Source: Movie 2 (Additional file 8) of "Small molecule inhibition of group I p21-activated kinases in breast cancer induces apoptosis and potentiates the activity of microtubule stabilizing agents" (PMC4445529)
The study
The authors examine the kinase PAK1 in breast cancer. They treat cultured cells with FRAX1036, a small molecule inhibitor of group I p21-activated kinases, with docetaxel (DTX), a chemotherapy drug that stabilises microtubules, or with both, and follow the cells over time.

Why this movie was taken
To check in a breast cancer line what had been followed in U2OS cells carrying fluorescent tubulin and histone. The cells are MDA-MB-175, a human luminal breast cancer line with PAK1 amplification. Phase contrast only, with no fluorescent marker; the cells are not described as synchronised. Four panels: top left, DMSO (control); top right, 2.5 µM FRAX1036; bottom left, 0.2 µM docetaxel; bottom right, 2.5 µM FRAX1036 plus 0.2 µM docetaxel. 20× objective, one frame every 10 min for 72 h of treatment, played at 15 frames/s (9,000 times faster). No clock, panel labels or scale bar in the frames; the exact delay between adding drug and the first frame is not given.

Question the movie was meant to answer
How do the appearance and fate of the cells change over 72 h in each treatment, and does the combination differ from either drug alone?

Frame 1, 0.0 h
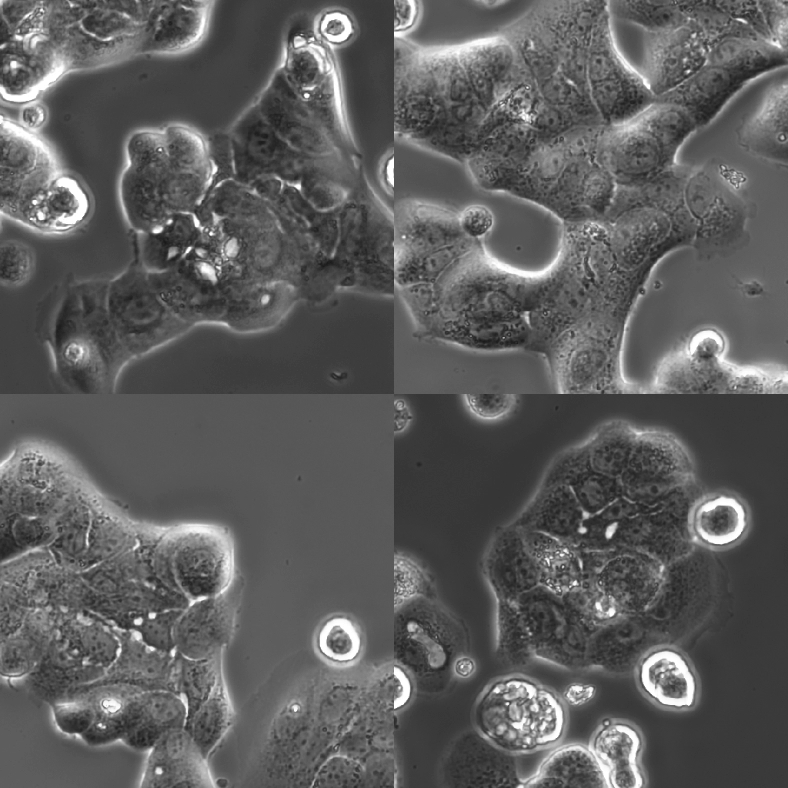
These are MDA-MB-175 luminal breast cancer cells, which grow as cohesive epithelial islands: neighbours adhere along their borders, and cells at the rim spread on the dish using actin-driven edges and focal adhesions. Microtubules carry cargo through the flattened interphase cells, then rebuild into a spindle at division, when a cell normally rounds up, aligns its chromosomes, divides and respreads. Docetaxel blocks the microtubule turnover the spindle needs, so the checkpoint should hold cells in mitosis until they die or slip out undivided. PAK1, amplified here, is known from other work to regulate actin, adhesion, microtubule regulators and survival signalling; FRAX1036 tests whether losing that activity changes shape or makes docetaxel more lethal.

At this first frame the islands look intact under all four treatments, with flat cells, visible nuclei and tight, refractile borders; bright pockets between or within some cells are probably trapped fluid or vacuoles. No drug effect can be read yet. Scattered round, refractile cells could be mitotic, loosely attached or dying, which phase contrast cannot settle in one frame. The combination field already holds several, including a swollen, vesicle-filled body beside the island, so later death there must be judged against this starting point.

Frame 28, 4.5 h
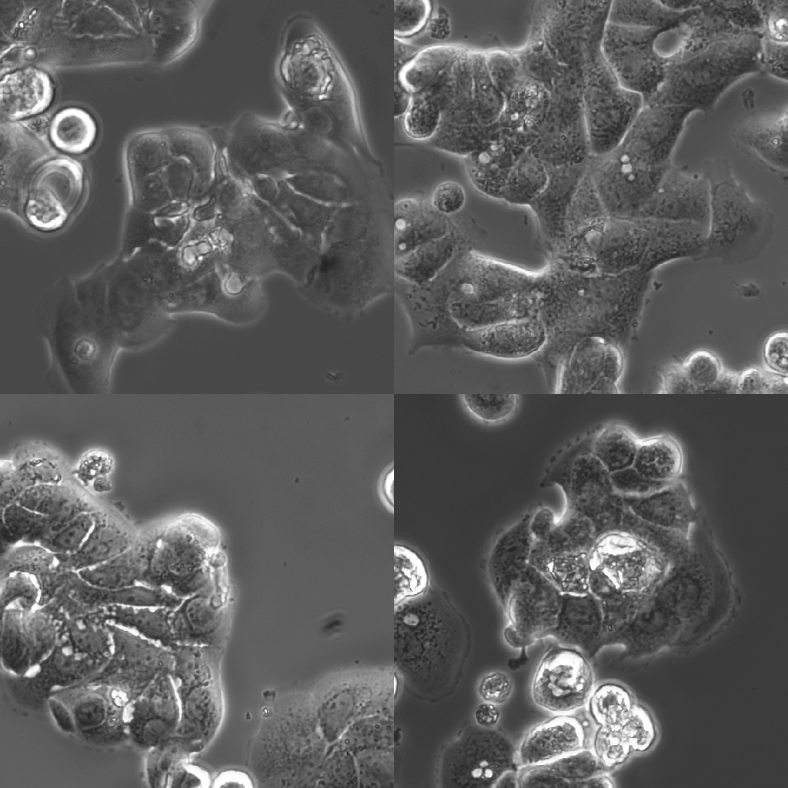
Within the first hours the island under the combination pulls in on itself while still holding together. Its cell borders become thick, refractile seams by 2–3 h. Parts of the rim then retract into concave notches and leave residue on the dish, and two cells at the far tip heap up against each other, although a broad lamella persists on one side. Adhesions are probably being lost unevenly under contractile tension, which fits PAK1's known roles in adhesion turnover and myosin control. Docetaxel alone also sharpens its borders, so the seams are not unique to the combination.

The control island keeps flattening and extends a thin edge, while cells under FRAX1036 alone rearrange without losing cohesion, some bunching at the rim. Clear mitotic arrest or a wave of death is not yet visible in any treatment.

Bright bodies merge and shrink inside the cell beside the combination island, supporting vacuoles there. The loose cells, including the swollen one, drift, so counting them would mislead.

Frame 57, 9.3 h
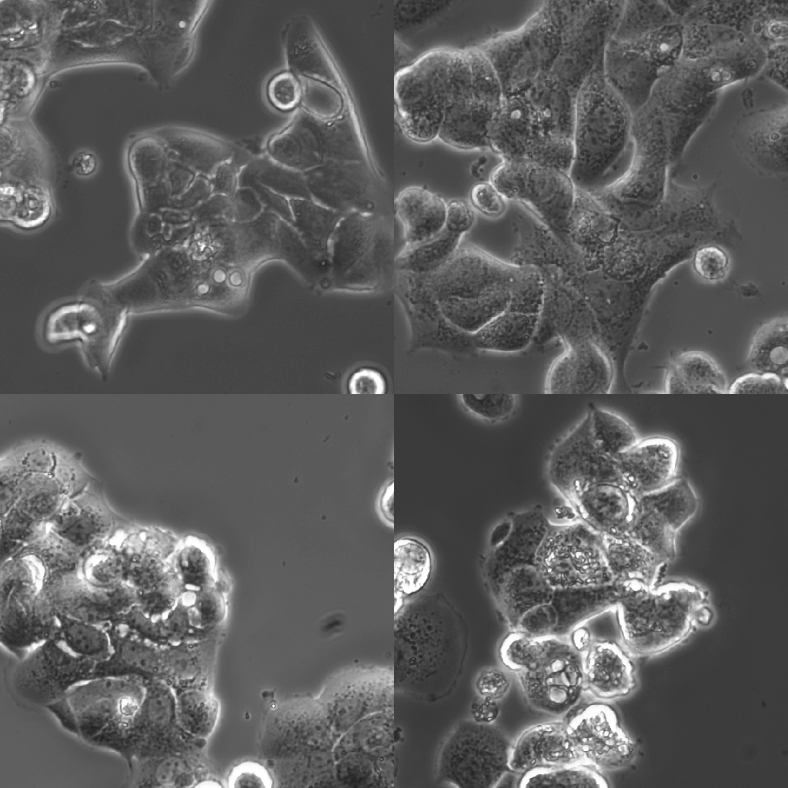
The combination island is now breaking its hold on the dish. Its broad lamella survives until about 6 h, then collapses by 7 h into a thick, refractile lobe, which pulls away by 9.3 h as a gap opens between island and lower cells. Such quick recoil suggests that adhesions gave way under actomyosin tension, with many cell-cell contacts holding longer. The cells stay large and granular, so this is retraction, not yet widespread death. The swollen body has drifted away; a different loose cell settles against the island, flattening between 4.5 and 6.5 h as it fills with vacuoles, so it is probably alive. A refractile sphere that lay inside or above it moves out at its edge by 7 h, either an engulfed cell escaping or two cells sliding apart.

Docetaxel alone heaps up the island's central cells and fills their borders with bright pockets; most of the outer rim holds, but one rim cell rounds up from about 8.5 h. Under FRAX1036 one rim cell blebs and collapses within about 30 min at 5.0-5.5 h into a small, granular sphere that is still round at 9.3 h, possibly dying, while neighbours rearrange into the gap. A control rim cell also collapses around 8.5-9.3 h, so isolated losses are background here. Sustained mitotic arrest is not yet evident.

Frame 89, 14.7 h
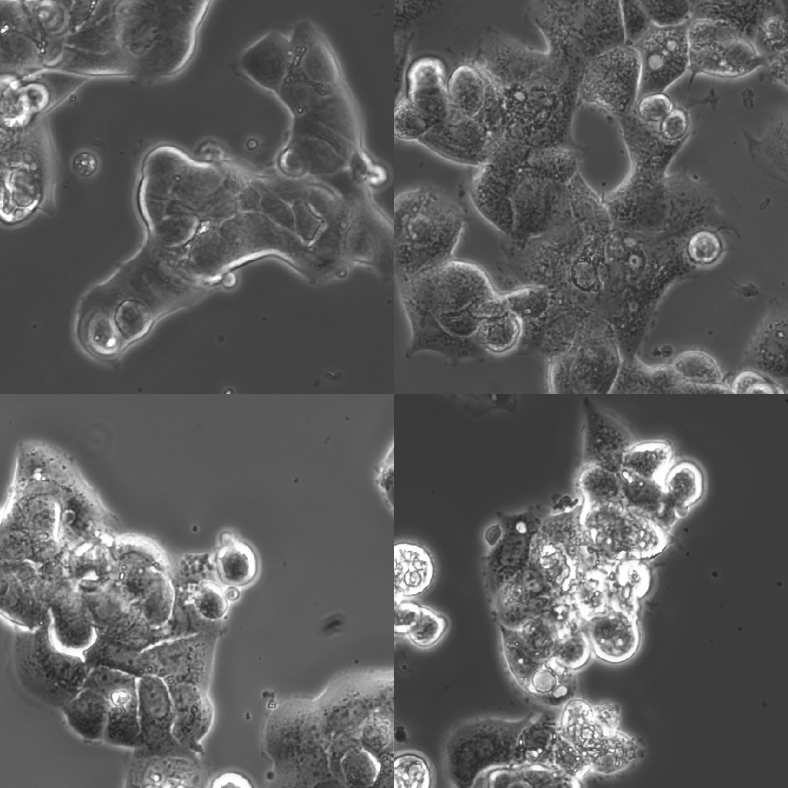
The combination island keeps contracting, but its cells are not simply let go. The recoiled lobe hangs on a narrow bridge until about 11 h, rounds into bulging units by 12 h, and is drawn back into the island by 13.8 h. Surviving cell-cell contacts probably transmit actomyosin tension once substrate grip fails. The isolated, spread cell beside it also collapses after 12.8 h, so neighbours are not needed to pull a cell off the dish. The vacuolated cell keeps reshaping its vacuoles, mostly into one large one at about 13 h and several again later, and stays attached.

Under docetaxel alone, the rim cell that began rounding at 8.5 h is still a sphere about 6 h later, and a smaller neighbour has stayed rounded, with a bleb, since about 10 h. Neither divides. This could be mitotic arrest or early death, while many neighbours stay flat. Under FRAX1036 a gap opens within the island from 12-13 h, and a cell on its edge rounds up from 13.7 h and splits into two equal spheres between 14.5 and 14.7 h. That is a division about an hour after rounding, so a cell given the inhibitor alone can still complete the step that docetaxel should block.

In the control a round cell respreads by 12 h. The rim cell I called an isolated loss instead rounds up and rejoins the island, so collapse can be reversible.

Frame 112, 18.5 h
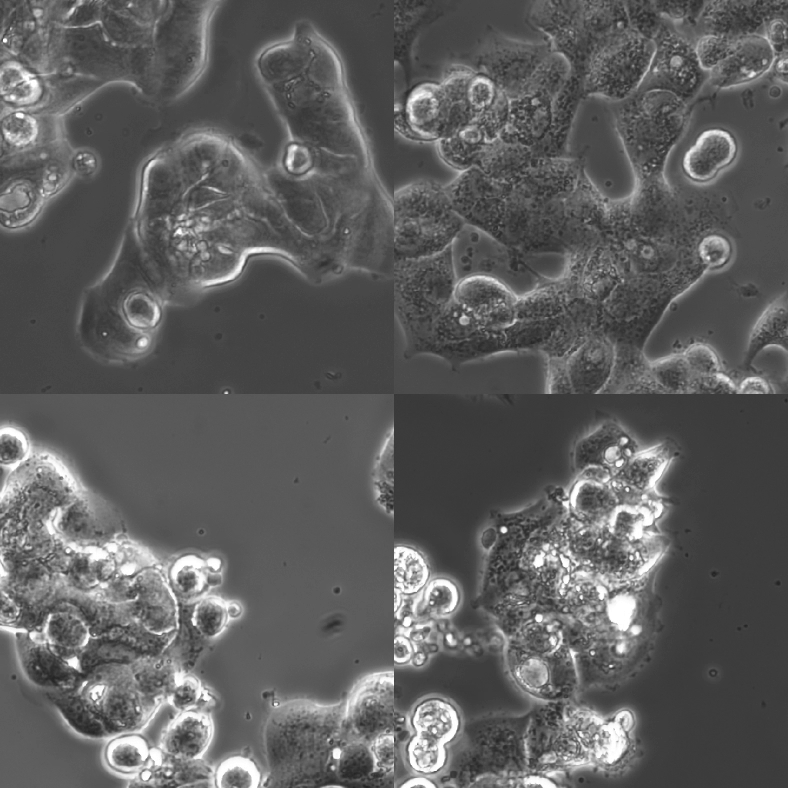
Under the combination, contraction proves partly reversible. A rounded cell at the island's lower rim flattens between 14.7 and 16 h and pushes out a broad lamella by 17-18 h, so it can still build actin-driven protrusions and adhesions despite both drugs. Meanwhile a bulging neighbour becomes irregular and then shrinks to a compact, highly refractile body at 18.5 h, probably dying. Vacuoles also appear in a second cell, at the island's tip, from about 17 h. Loose cells nearby shed beaded blebs, suggesting apoptosis, though phase contrast cannot confirm it.

Docetaxel alone now shows the clearest shift: the lower rim retracts from about 16.7 h and several of its flat cells become spheres. The two earlier round cells stay round and blebby, by now for about 8-10 h, without dividing, which fits checkpoint arrest better than before, although chromosomes are not visible and early death remains possible.

Under FRAX1036 the two daughter cells flatten by about 15.3-16 h and rejoin the island, completing the division. The two-lobed body at 18.5 h drifted in, so it is not evidence of another one here. The control island stays cohesive.

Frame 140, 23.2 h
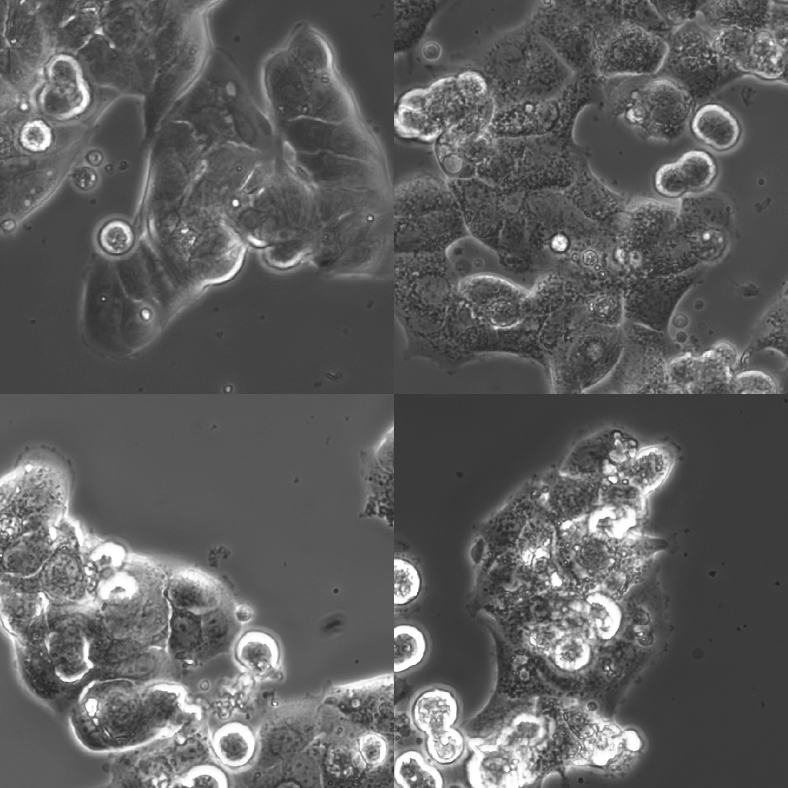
Docetaxel-treated cells now diverge in fate. One of the two long-rounded rim cells flattens by about 19.5 h, after some 10 h; the other follows at about 22-23 h, after some 14 h, with no clear division into daughters. The first shows dark, nucleolus-like spots again by about 20 h, so it has probably rebuilt an interphase nucleus. This weakens early death and makes mitotic slippage, exit from arrest without dividing, plausible, though chromosomes remain invisible. A loose sphere drifts in at about 23 h trailing granular fragments, probably a dead cell's debris from elsewhere.

Under the combination, the spread lower-rim cell and the vacuolated cell beside it, whose large vacuoles shrink, meet the cells below from about 19.3 h, closing the gap opened at 9.3 h. Adhesion and protrusion therefore persist despite both drugs. Other cells round up in the island, and by 23.2 h one sits among vesicles that suggest blebbing. The compact body I called probably dying reshapes at 19.3 h, so its fate was called too early.

Under FRAX1036, a cell bridging the internal gap retracts after 22.3 h. The rim sphere formed at 5.5 h loses its refractile outline within about 10 min at 22.8 h and lies as a pale, granular disc on its neighbour, either respreading, breaking down or being taken up. Control cells spread and link neighbouring islands.

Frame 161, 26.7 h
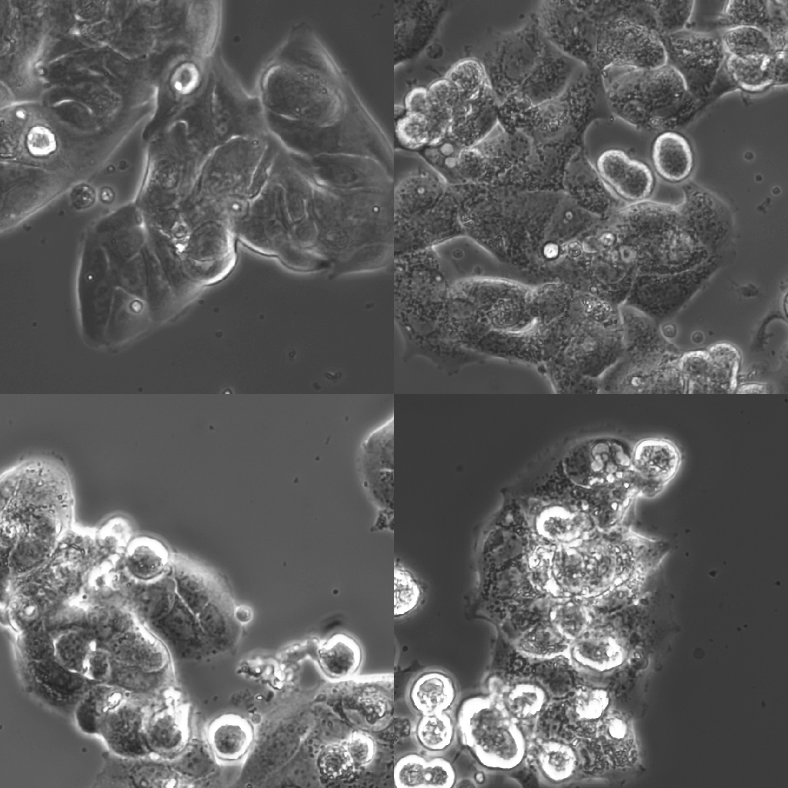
The combination island keeps losing flat cells from its interior and tip, yet its edge stays active. The elongated tip cell contracts into a sphere around 24-25 h, and a round cell inside the island stays round from 23.7 to 26.7 h without dividing. Docetaxel arrest could explain this, as could contraction and crowding onto neighbours. Meanwhile the upper rim extends a thin lamella from about 25 h, so actin protrusion persists. The vacuolated cell there is the one near the tip, not the earlier lower-rim cell; its vacuoles merge at 26 h and are several again by 26.7 h, so it is probably alive.

Under docetaxel alone, a cleft opens from about 25 h between the outer cells and the main island, suggesting contraction has overcome some adhesions. More round cells appear at the upper rim, and granular debris trails from a drifting sphere below.

Under FRAX1036, the retracted bridging cell respreads against its upper neighbours by about 25 h: reversible detachment, not death. Two smooth refractile bodies drift in the gap unattached. In the control, a rounded rim cell flattens by 25 h with no division seen.

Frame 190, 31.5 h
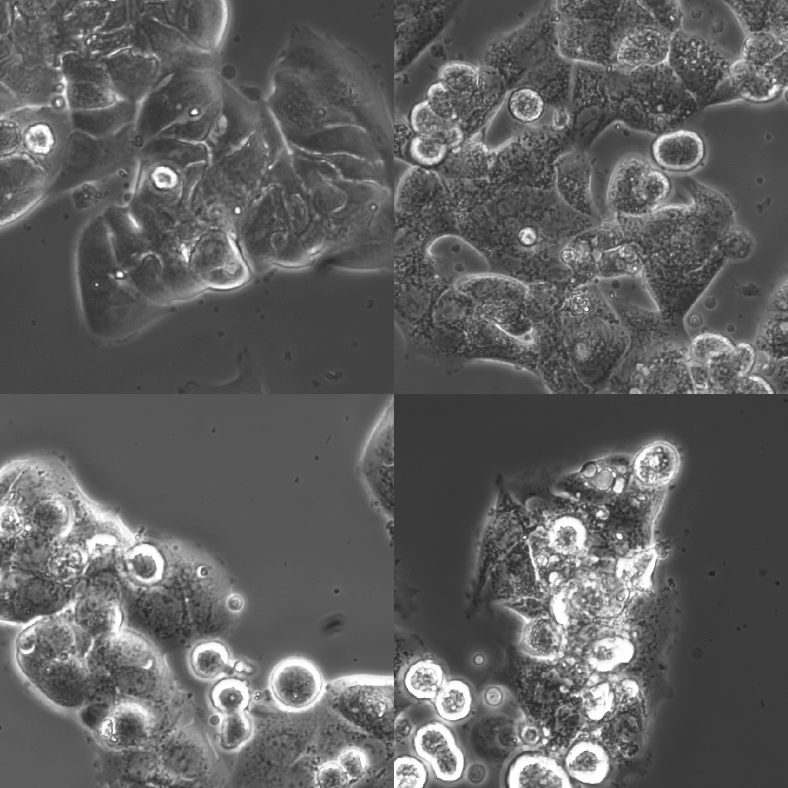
Under the combination, the island stays tethered while it is pulled apart from within. The upper rim that had extended a lamella retracts by 29-30 h, leaving a notch between the vacuolated cell and a flat rim cell now stretched between pointed corners. This suggests that a few adhesions hold against actomyosin tension. Inside, more cells bulge, and the one rounded since 23.7 h remains so after nearly 8 h without a visible division. That strengthens the case for docetaxel arrest, though dying or crowded cells could look similar. The vacuolated cell keeps reshaping its vacuoles and is probably alive.

Docetaxel alone keeps a rim cell round throughout, but the outer flat cells stay spread and close much of the earlier cleft, so that detachment was partly reversible. The loose fragments drift away, which is not recovery.

Under FRAX1036, one of the two bodies I called unattached flattens onto the cells below by about 29 h, so it was a living cell. Another rounds beside a newly opened gap around 30.7 h. Control cells stay broadly flat and cohesive.

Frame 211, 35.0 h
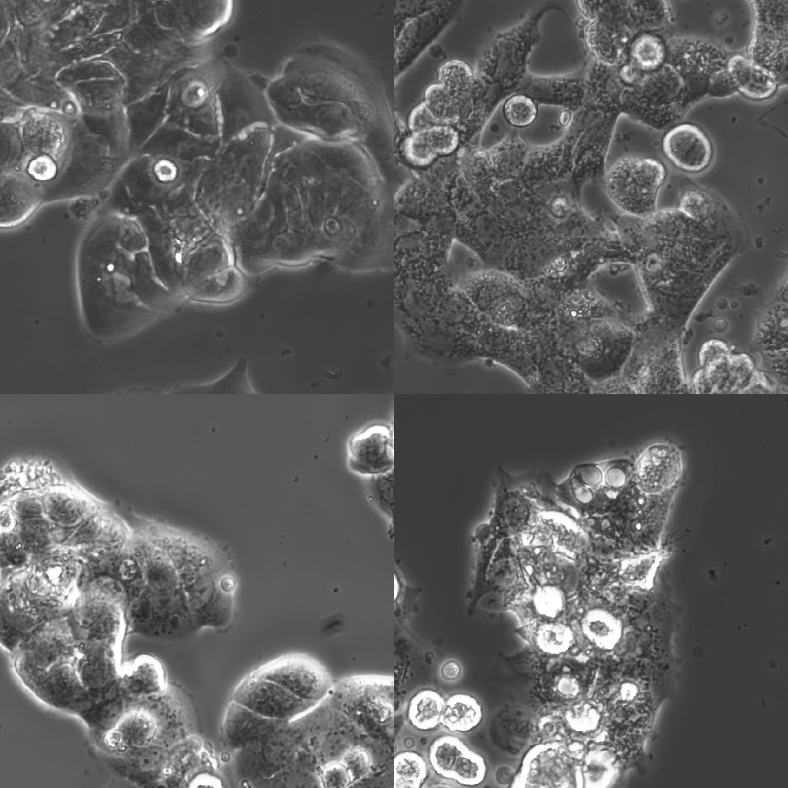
Under the combination, the cell rounded since 23.7 h finally leaves that state: it elongates at 33.8 h and flattens into a crescent against its neighbours by 34.3 h, with no daughters visible. After about 10 h, this fits docetaxel arrest ending in slippage and argues against it having been dead, although chromosomes remain invisible. The tip sphere also flattens, while several mid-island cells contract into compact, refractile bodies, possibly entering arrest or dying. Cells therefore trade states within an island whose rim stays anchored.

Docetaxel alone shows similar turnover. The long-rounded rim cell flattens at 34.3 h without clear division, while the large loose sphere and nearby smaller bodies give way to a spreading, multi-part dome by 33.8 h, probably several living cells reattaching. The cleft reopens, and a distant flat cell contracts and blebs from 33.3 h.

Under FRAX1036, one cell rounds at 32.7 h and stays round, and more gaps open, suggesting retraction without dispersal. Control cells reshape their borders but stay cohesive.

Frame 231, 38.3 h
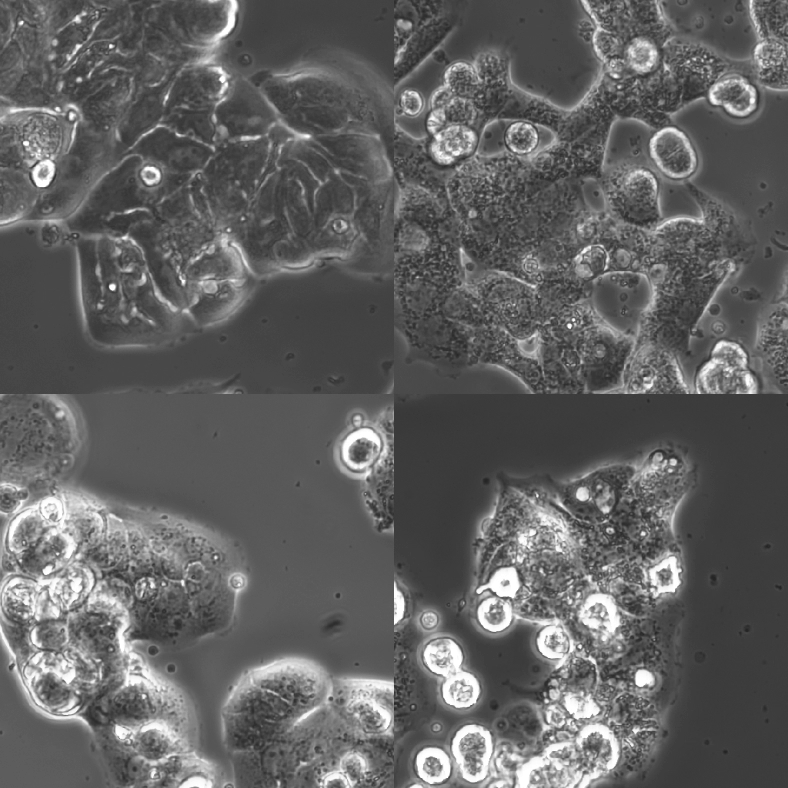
Under the combination, the island now sorts contracted cells to its margin. Of the compact bodies in its middle at 35 h, one reaches the rim by 36.7 h and sits just outside it as a sphere by 37.2 h. A second follows and grows a short tail by 37.8 h, and another round cell lies at the widening notch by 38.3 h. Neighbouring cells probably squeeze out rounded cells that have lost substrate grip, a process resembling epithelial extrusion. Arrest and early death both remain possible, since none visibly divides or fragments. Meanwhile the pinned rim cell shrinks into an angular, refractile body, whereas the tip cell flattens and the vacuoles change from large bulges to smaller ones, so retraction is still selective.

Under docetaxel alone, the heap resolves into crowded, rounded cells while the outer lobe stays flat. Under FRAX1036, the cell that settled in the gap rounds around 36-37 h and is flattening by 38.3 h. The other loose oval body carries a midline that has been visible on and off since about 27 h. So lasting a partition fits two cells pressed together better than a division in progress. Control cells stay flat and cohesive.

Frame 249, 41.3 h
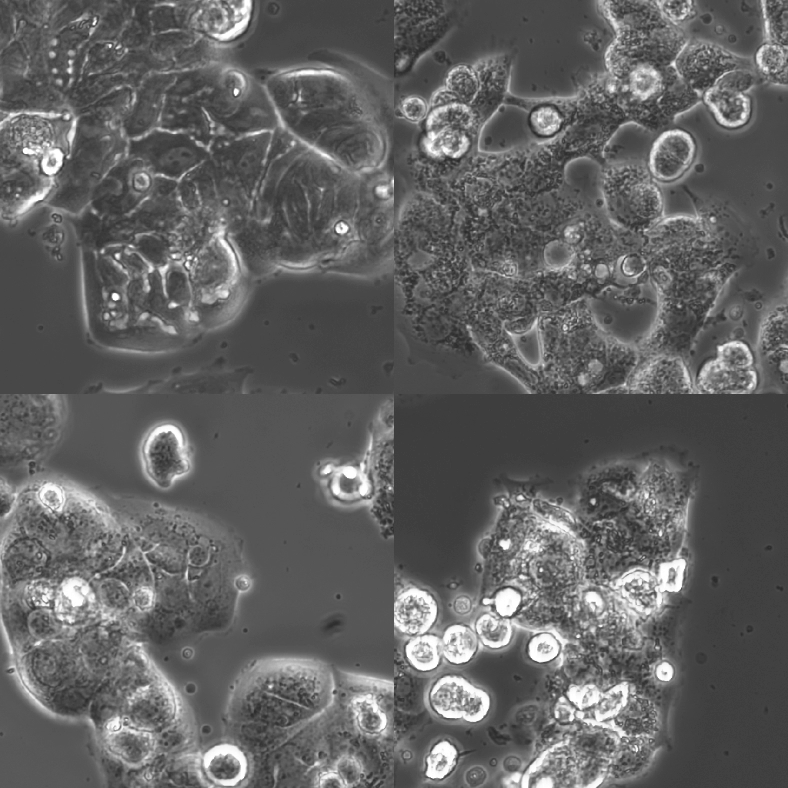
Under the combination, another rounded cell inside the island respreads. The large sphere beneath the tall, folded region becomes lobed by 39.3 h and flattens along its neighbours by 40.3 h, with no clear daughters, which fits slippage or release from crowding better than death. The cells at the notch stay round instead, and drifting spheres join them in a chain. Their separation from the island is lasting so far, but their smooth outlines do not establish death. The pinned rim body stays angular and refractile, so it may be dying, while the vacuolated cell flattens and its large vacuoles are no longer obvious.

Docetaxel alone shows broader recovery: most of the crowded heap sinks into a smoother, spread sheet by about 39.8 h, so many of those cells were alive. A distant round cell turns irregular and blebs after 40.3 h, an uncertain fate.

Under FRAX1036, the loose oval body keeps both its midline and its smooth outline, as an adhering pair of cells would; gaps are still being reshaped. Control cells stay cohesive while refractile pockets grow along the lower island's borders.

